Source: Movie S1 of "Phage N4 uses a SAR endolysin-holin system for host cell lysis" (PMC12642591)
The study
The authors use genetics, plasmid expression and infection assays to ask which proteins of phage N4, a virus of Escherichia coli, act at the end of infection when progeny leave the host, and how the timing is controlled.

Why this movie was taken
To look at individual infected cells, because most other measurements follow the optical density of whole cultures. E. coli MG1655 was infected with wild-type N4 at about 5 phages per cell, shaken at 37°C, and put directly from the culture under a coverslip about 180 min after infection. Single greyscale panel, 100× phase-contrast oil objective; no fluorescent marker, so cells look dark with bright halos. Two cells are in view at the start. The printed clock, which overlaps a cell, runs from 0 to 29.962 with no unit shown; seconds fit the frame count and the stated 11 frames per second rendering. Scale bar 5 µm.

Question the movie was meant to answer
What do the shape and appearance of individual infected cells do over this period, how quickly, and do the cells behave alike?

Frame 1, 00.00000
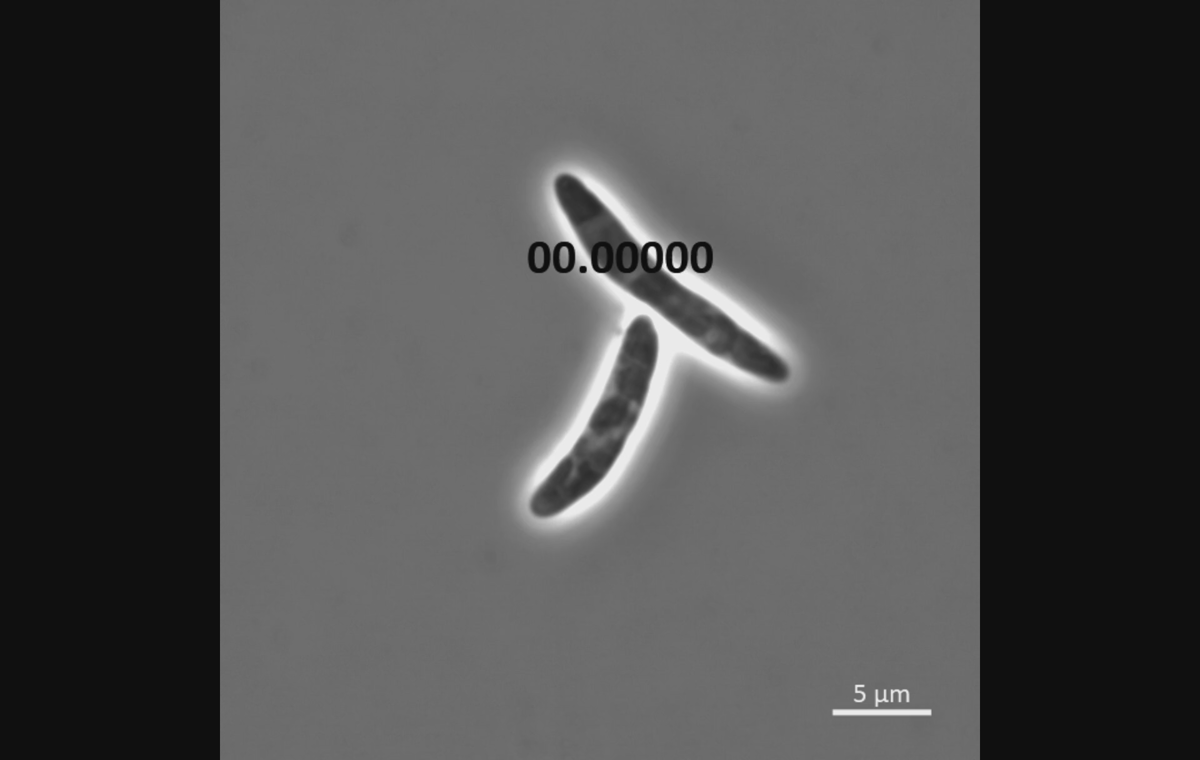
These two E. coli cells are late in infection by phage N4 and, although internally disorganised, are still intact. Each cell resists turgor with a three-layer envelope: the inner membrane holds in the cytoplasm, the thin peptidoglycan mesh sets the rod shape, and the outer membrane adds stiffness. To free their progeny, tailed phages generally breach all three, using a holin or pinholin on the inner membrane, an endolysin on the peptidoglycan and spanins on the outer membrane. Other work shows that N4 carries a signal-anchor muramidase and lyses unusually late, through lysis inhibition (PMC7650795), with bursts of about 3000 (PMC4496689). The movie tests how an individual cell's shape fails, how fast, and whether neighbours fail together.

About 180 min in, both cells are phase-dark, so they retain dense cytoplasm, and both remain rods, so their walls still bear load. They are roughly 11 and 16 µm long, well above a typical E. coli, which suggests growth without division, though the clock could hide a septum in the longer one. Their cytoplasm is patchy: the curved cell has pale gaps between dense masses, and the longer one has a sharply bounded dense polar zone. These patches may reflect phage accumulation, rearranged DNA or local membrane retraction; phase contrast cannot tell which.

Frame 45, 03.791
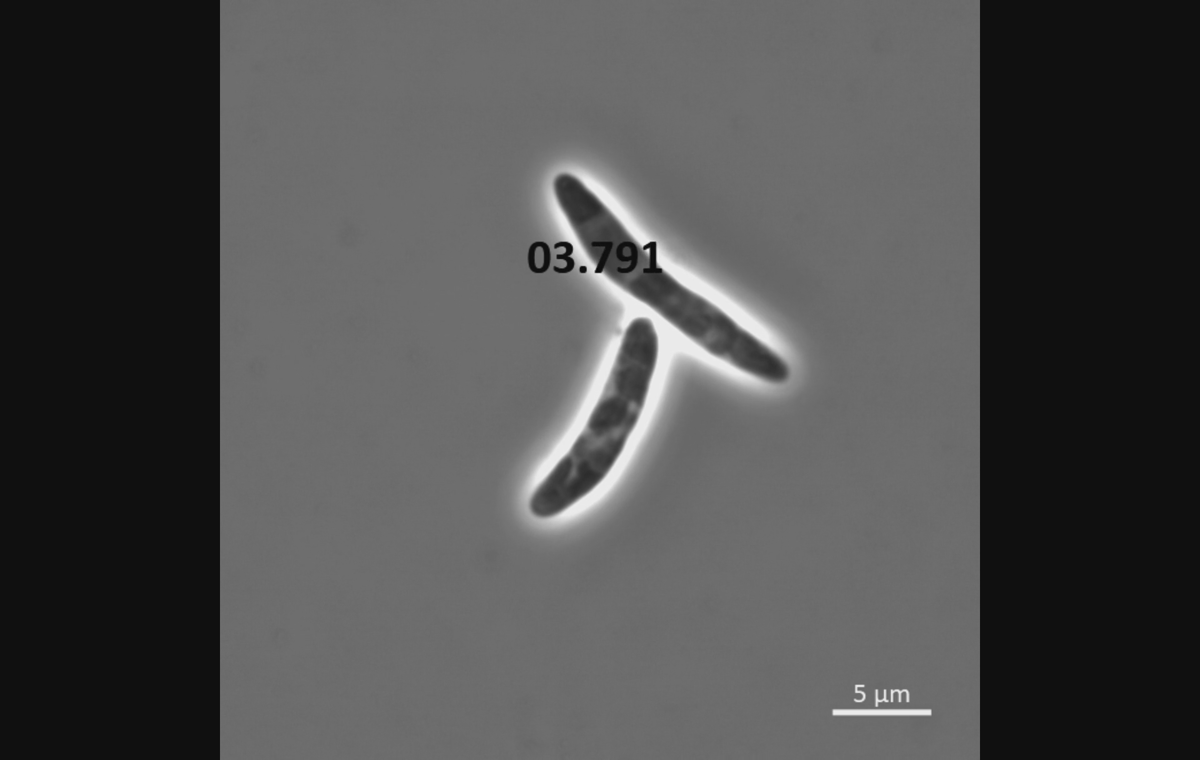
Both cells are still holding together: over nearly four seconds neither bends sharply or turns pale. The cytoplasm is therefore retained and the peptidoglycan still carries the load. The curved cell does broaden very slightly, by about 0.04 µm or 2%, while the longer cell's width holds to within about 0.02 µm. That is the direction expected if the curved cell's wall has begun to yield, but it is too small to establish that lysis has started. In other phages, membrane depolarisation can release and activate a signal-anchor endolysin, and the enzyme can then cut many wall bonds before the rod shape gives way. Neither step need be visible in phase contrast.

The patchy interior is stable. The curved cell keeps nearly the same dense masses and pale gaps, and the longer cell keeps its sharply bounded polar zone. Small proteins can cross several micrometres of E. coli cytoplasm in seconds, so freely mixing protein would probably have blurred these borders. Large, slow assemblies, such as crowded phage or compacted DNA, or membrane-bounded spaces fit better, but the images cannot separate them. The curved cell's end near its neighbour shifts by less than 0.1 µm, too little to call contraction.

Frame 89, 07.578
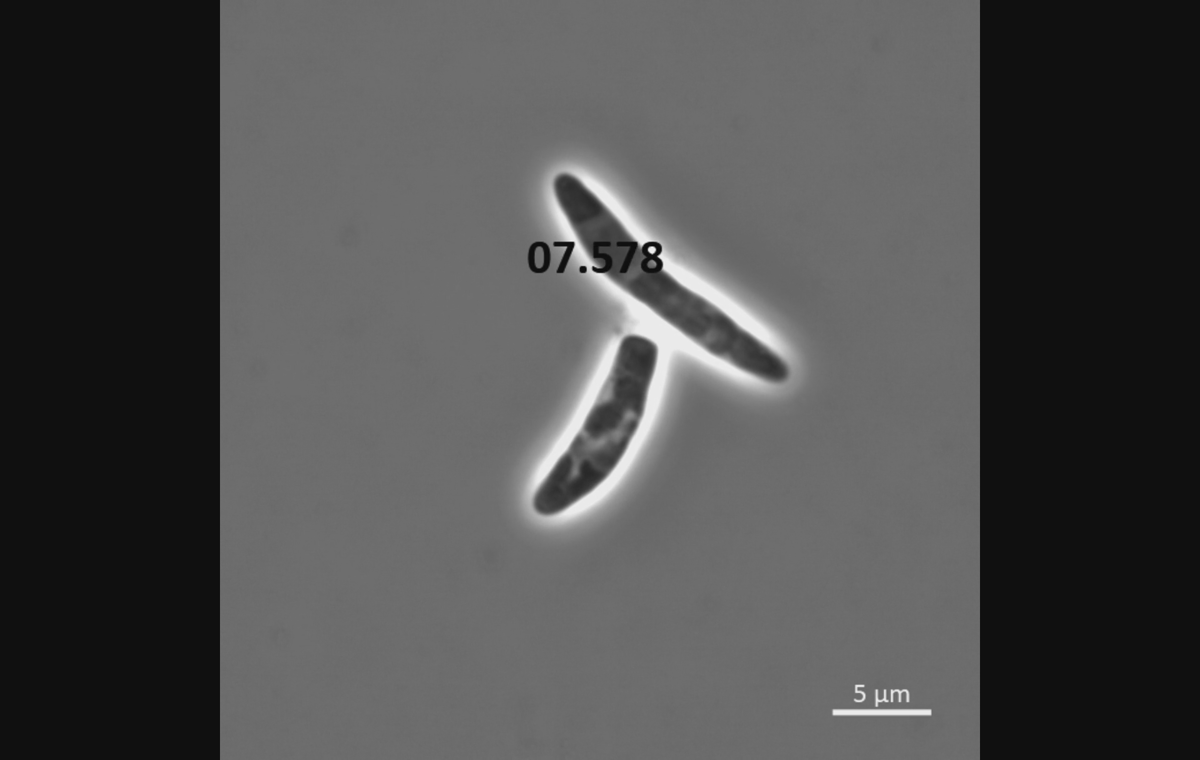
The curved cell is losing its rod proportions while retaining its contents, so its peptidoglycan is probably failing before its membranes open widely. Over about 3.8 s its dense body shortens by roughly 1 µm, a tenth of its length, slowly and then faster, and nearly all of this is at the pole beside the neighbour, where the contents draw back and blunt. Meanwhile its middle broadens from about 2.2 to 2.5 µm and its projected area stays within 1%. Leakage should shrink the cell without widening it, so the volume is probably being redistributed: a side wall weakened by N4's muramidase yields to turgor and contents move in from the pole. Phage Mu, which also uses a signal-anchor endolysin, shows a slight rounding before its explosive burst (PMC9239132). The acceleration would fit load shifting onto fewer intact bonds.

A fixed speck and a faint trace remain where the pole had been, so some polar envelope may be staying in place while the inner membrane and contents pull away from it.

The cell stays phase-dark, so bulk release isn't yet visible. Its pale gaps widen and merge between the dense masses, perhaps as contents are displaced. The longer cell doesn't change, so these neighbours differ in timing.

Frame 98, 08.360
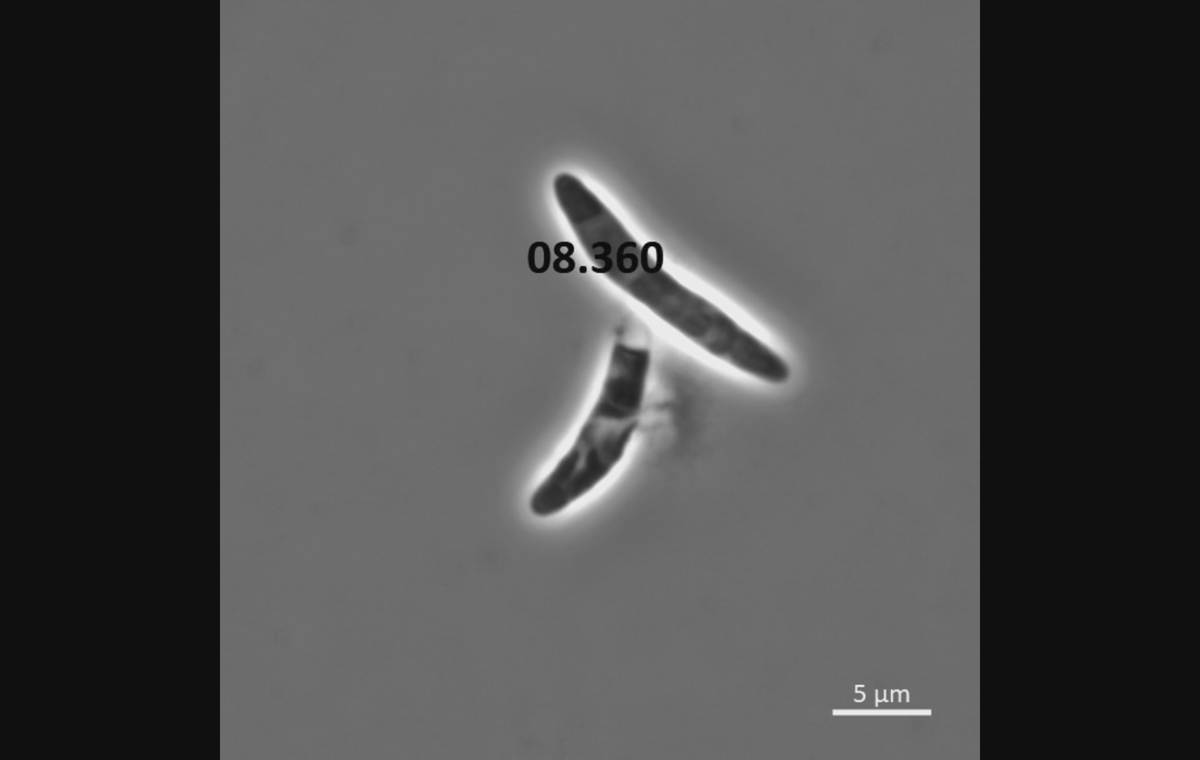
The curved cell bursts through its side wall and expels contents under pressure, so it had kept some turgor until the envelope gave way. By clock 8.10 the dense contents have withdrawn a further 0.35 µm from the pole, leaving a pale cap outlined by a persisting polar envelope, so cytoplasm separated from the polar wall before any opening was visible. At 8.19 a rounded dark bleb just under 1 µm across emerges from the convex flank near mid-cell, close to where that flank had bulged most. By 8.28 it has become a streaky plume reaching about 2 to 3 µm into the medium, and the body narrows by about 0.2 µm as it loses volume. Diffusion alone would not carry large material that far, in one direction, so quickly. A local hole suggests the weakened peptidoglycan tore at its weakest point, with both membranes breached there. The plume probably mixes cytoplasm, DNA and phage, but single virions are not resolved.

In phage lambda most bursts start at a pole (PMC10865782), whereas here one pole empties first yet the side wall is what opens. Dense blocks remain on both sides of the breach, so release is incomplete, perhaps because contents are gel-like or partitioned by membrane. The neighbour is unchanged, despite lying beside the burst.

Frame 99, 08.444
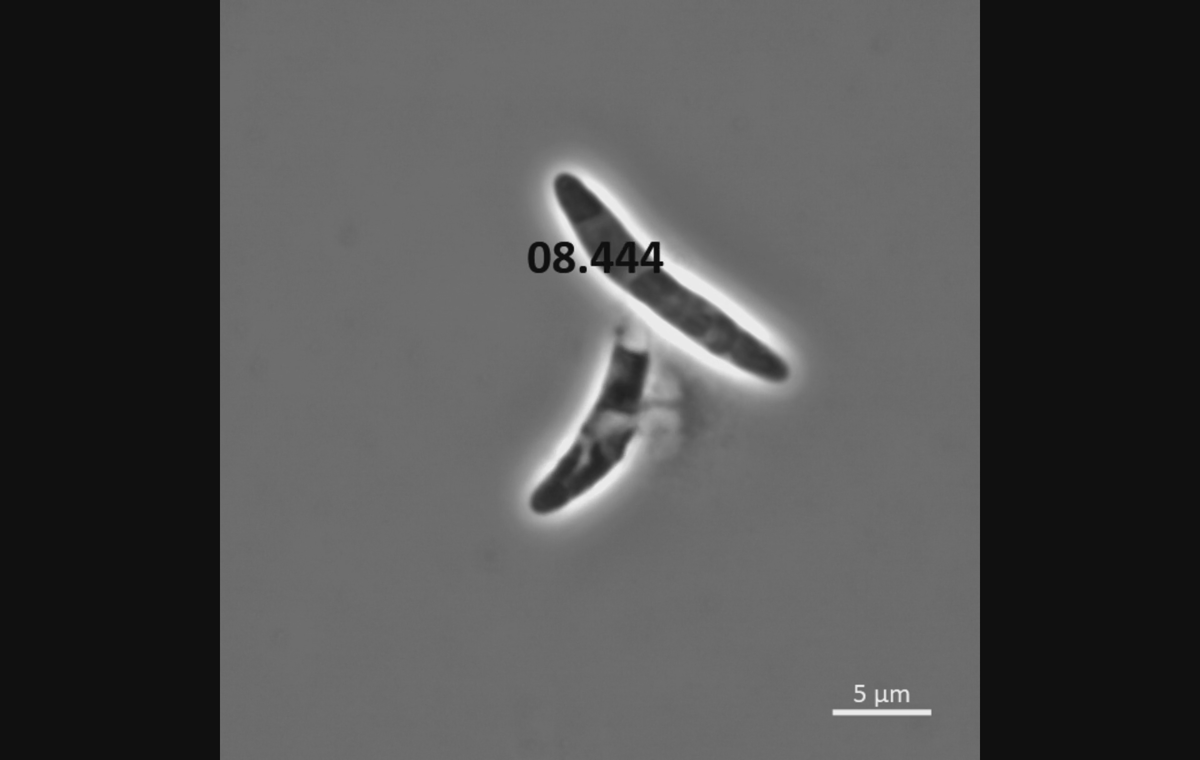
The burst cell's outflow pauses at its front while the expelled material swells beside the breach. Over these 0.08 s, the streaks beside the convex flank give way to two pale, rounded lobes, each about 2 µm across, with a thin dark strand between them. Their outer edge barely advances, and the dark haze beyond them thins as finer material spreads into the medium. The first jet has probably relieved part of the turgor, but a single 0.08 s step is too short to tell a pause from the end of pressure-driven flow.

The rounded outlines suggest that membrane, freed from the wall, is bulging through the gap or resealing around fluid, so part of what I called a plume may be membrane-bounded. A swelling gel of DNA and cytoplasm, partly out of focus, could look similar.

The remaining body holds its curved outline, dense blocks and pale polar cap, so up to this moment the wall has opened only locally. Much of the cell's content, perhaps including phage, is still inside. The neighbour remains intact.

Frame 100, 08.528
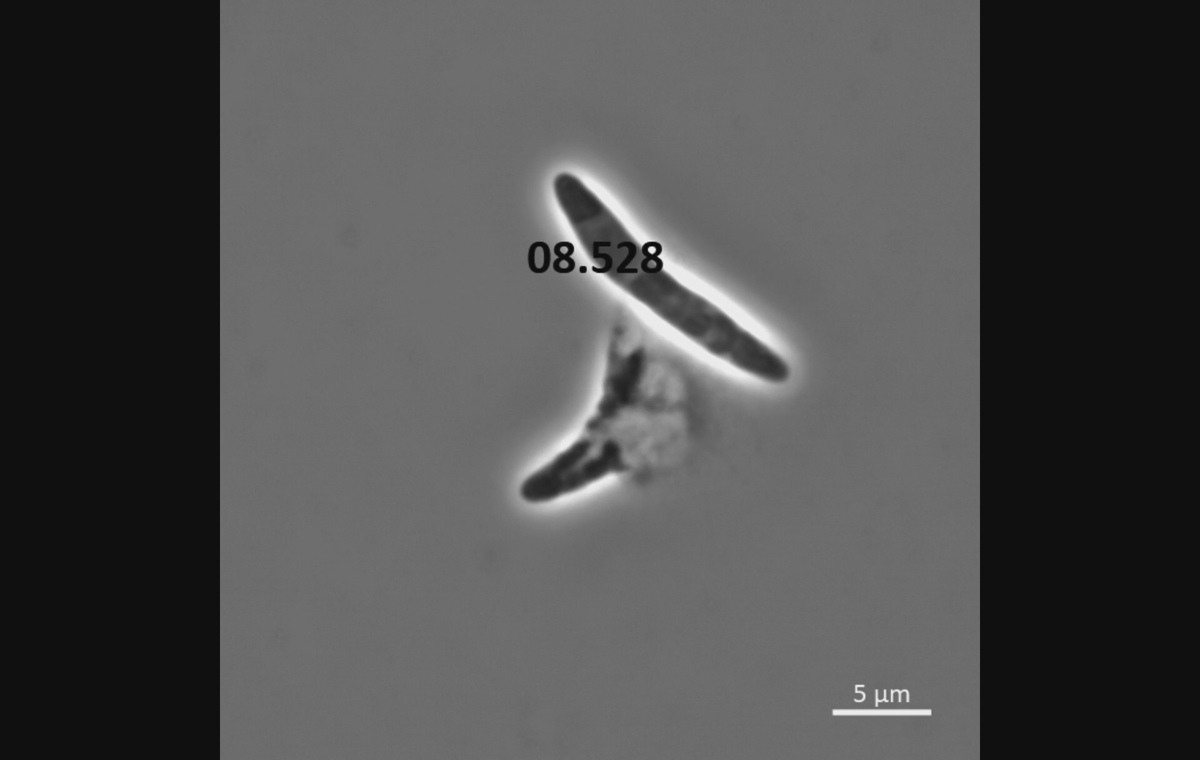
The burst cell's wall is now failing along much of its convex flank, so the breach has grown from a local hole into a long tear. Within 0.08 s the two halves fold toward the concave side, where the remaining envelope acts like a hinge, and the far pole swings by about 0.8 µm. The dense block nearer the neighbour thins to an irregular strip along that hinge, and the pale polar cap distorts. Stored wall tension and the push of emerging contents could both open a muramidase-weakened sacculus this way.

The extruded mass grows to about 3 to 4 µm across in its larger lobe, mostly by filling the opened mid-cell while its outer edge moves out by about another 0.5 µm, so outflow has resumed. Its coarse, granular texture favours a swelling gel of DNA, cytoplasm and perhaps phage over smooth membrane bubbles. The far half stays dense, and the neighbour remains intact.

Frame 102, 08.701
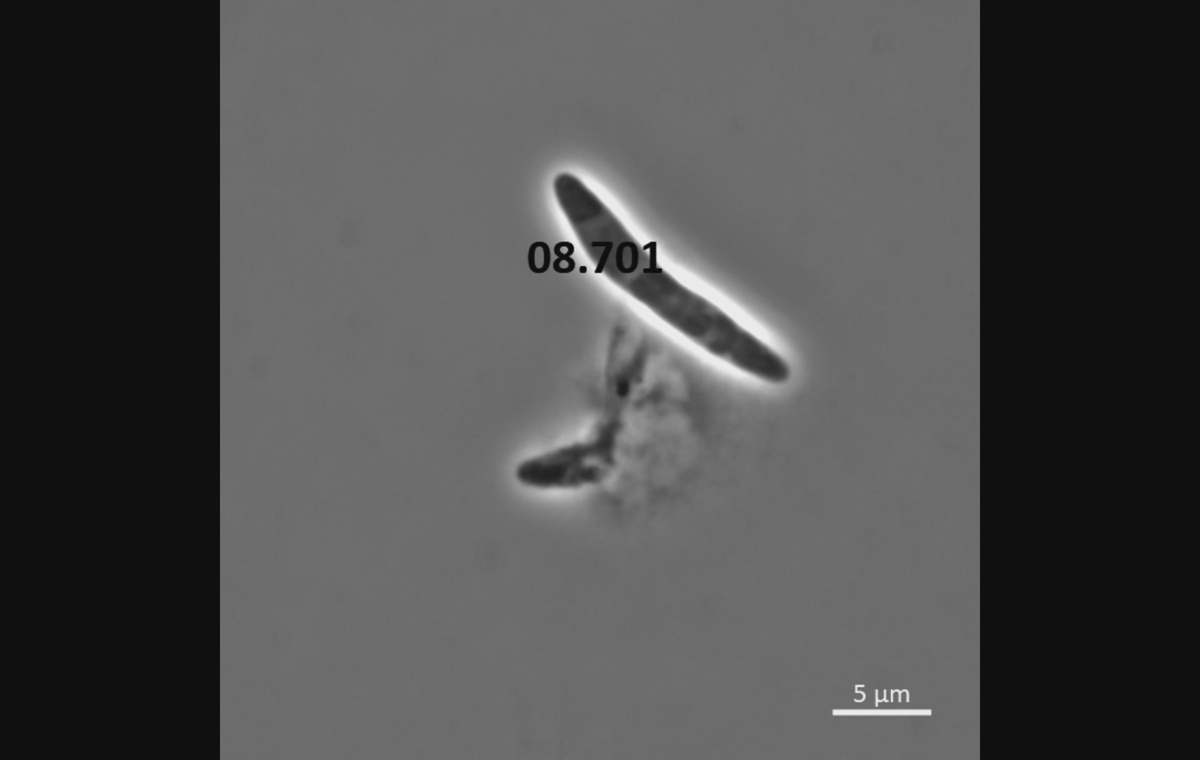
The burst cell is now losing the envelope that held its two halves together, so disassembly has spread beyond the long tear. Over 0.17 s the dense strip along the concave "hinge" breaks up and the bright edge there disappears. Faint haze emerges on that side too, so the hinge was probably giving way as well. The half beside the neighbour empties to a pale V-shaped remnant ending in a dark knot, probably collapsed envelope with trapped contents. The far half swings about another 1 µm; its pole stays dense as its open end frays.

The released lobes merge into one granular mass roughly 5 by 8 µm, spreading 1 to 2 µm mainly around the far half's open end. A free N4-sized particle could diffuse about that far in this time, so distance alone no longer demands pressure. The persistent clumps suggest that DNA, cytoplasm or membrane still hold much of it together, while finer material disperses.

The neighbour remains intact though the debris reaches its side.

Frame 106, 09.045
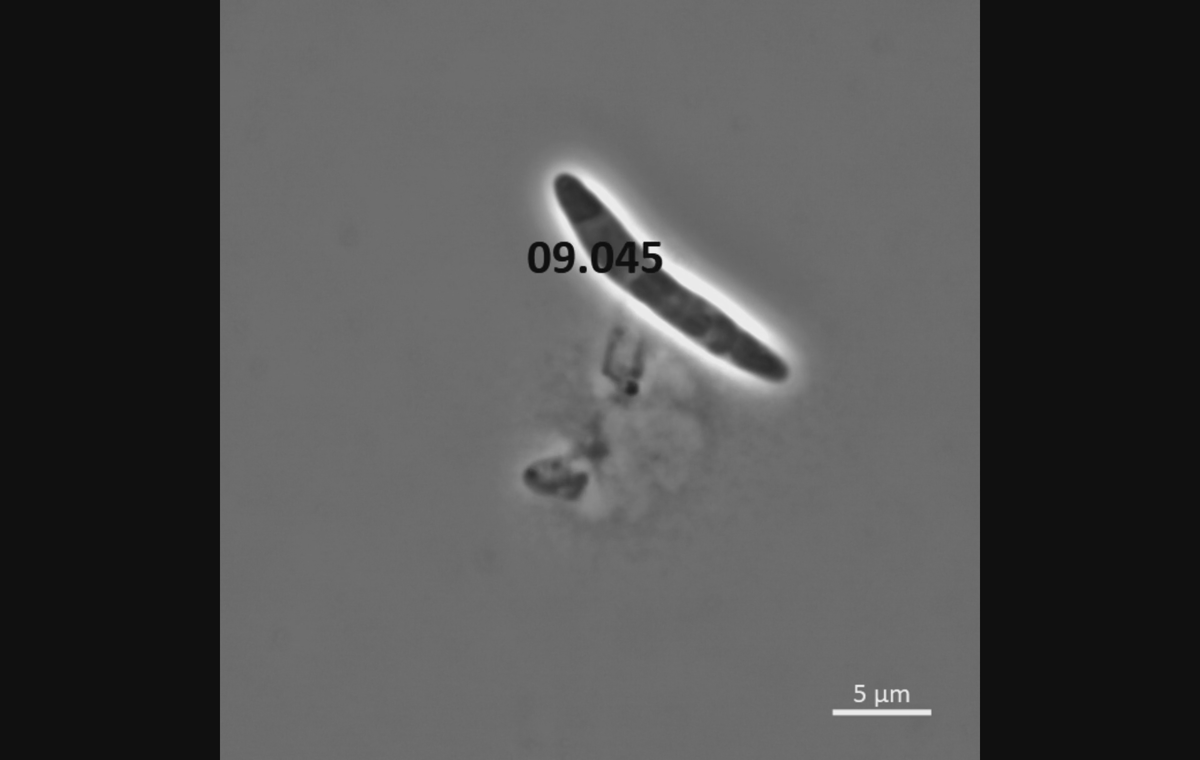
The burst cell is now losing its last large store of contents as the far half empties and comes apart. Over 0.34 s this half loses much of its phase density and halo, shortens from about 4.5 to 3 µm, and broadens into a blunt, mottled fragment. The dense material joining it to the released mass breaks down to a fading clump. Since its end is already open, turgor probably isn't widening it. A muramidase-weakened wall that no longer holds the rod shape, with membrane pulling it rounder, would fit, although tilting could mimic some of the shortening.

Not all of the envelope dissolves. Beside the neighbour, the V-shaped remnant opens into two thin walls joined at a dark knot, so my "collapsed envelope" was partly wrong: this piece still keeps some shape. Outer membrane, residual peptidoglycan or both could support it.

The released mass barely expands but loses contrast, consistent with finer material, perhaps including phage, diffusing away from a slower gel. The neighbour is unchanged.

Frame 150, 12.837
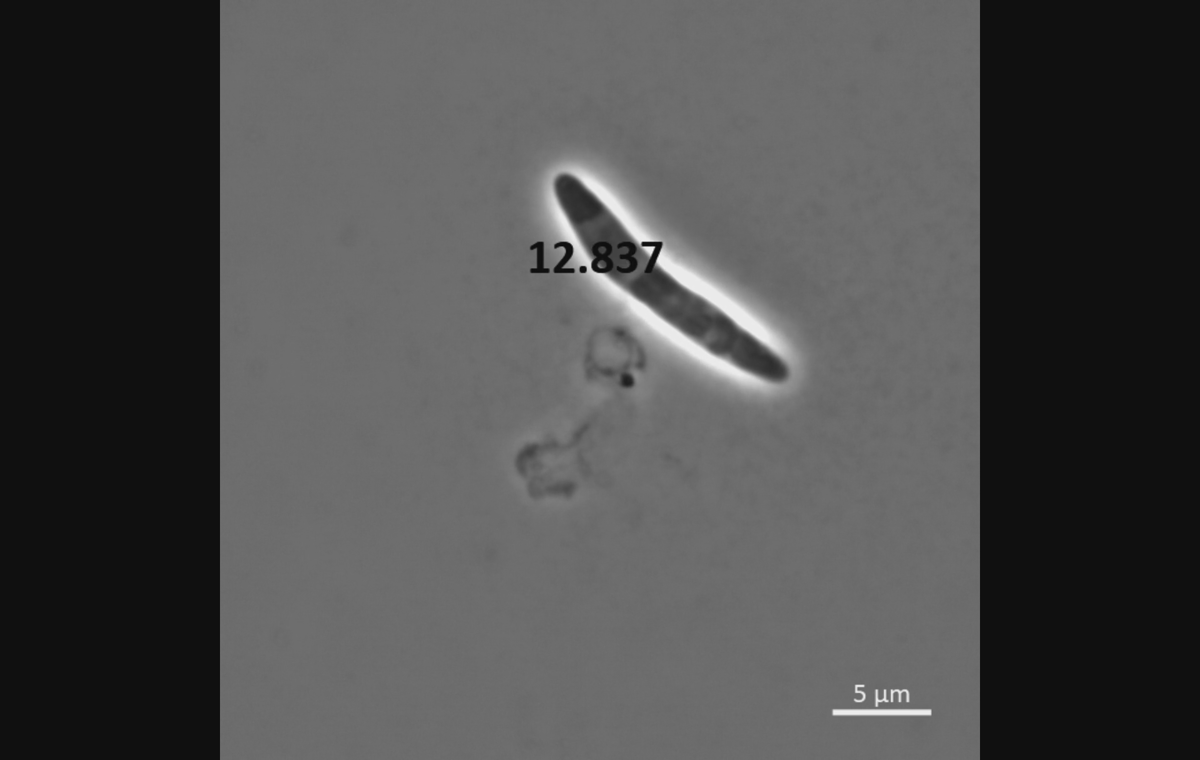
The burst cell has finished emptying, leaving envelope ghosts too weak to hold a rod shape. Most of the granular cloud fades within about 1.3 s. Free N4-sized particles could diffuse several micrometres in that time, so the cloud was probably mostly phage, ribosomes and protein. This weakens my slower-gel reading, although dilute DNA could persist unseen.

The far half fades to an angular outline over the same period. Beside the neighbour, the two parallel walls bow apart by about clock 10.9 into an almost closed outline some 3 µm across including its flared edges. Over the next two seconds this resolves into a round contour about 2.2 µm across, with separate wall pieces hanging at its sides. With turgor gone, membrane rounding up without a stiff sacculus is the likely cause, as expected after muramidase digestion. The circle may be a membrane resealing inside an open cup of outer envelope, and the dark knot may be trapped contents.

A thin strand, envelope or DNA, joins the two ghosts until about 11.2, so the hinge had not broken completely at the burst. Its end at the knot then fades while the part on the far ghost persists, so the link has thinned, parted or left focus.

The neighbour stays dense and rod-shaped amid the released material. Its outer membrane would shield its peptidoglycan from any external lytic enzyme.

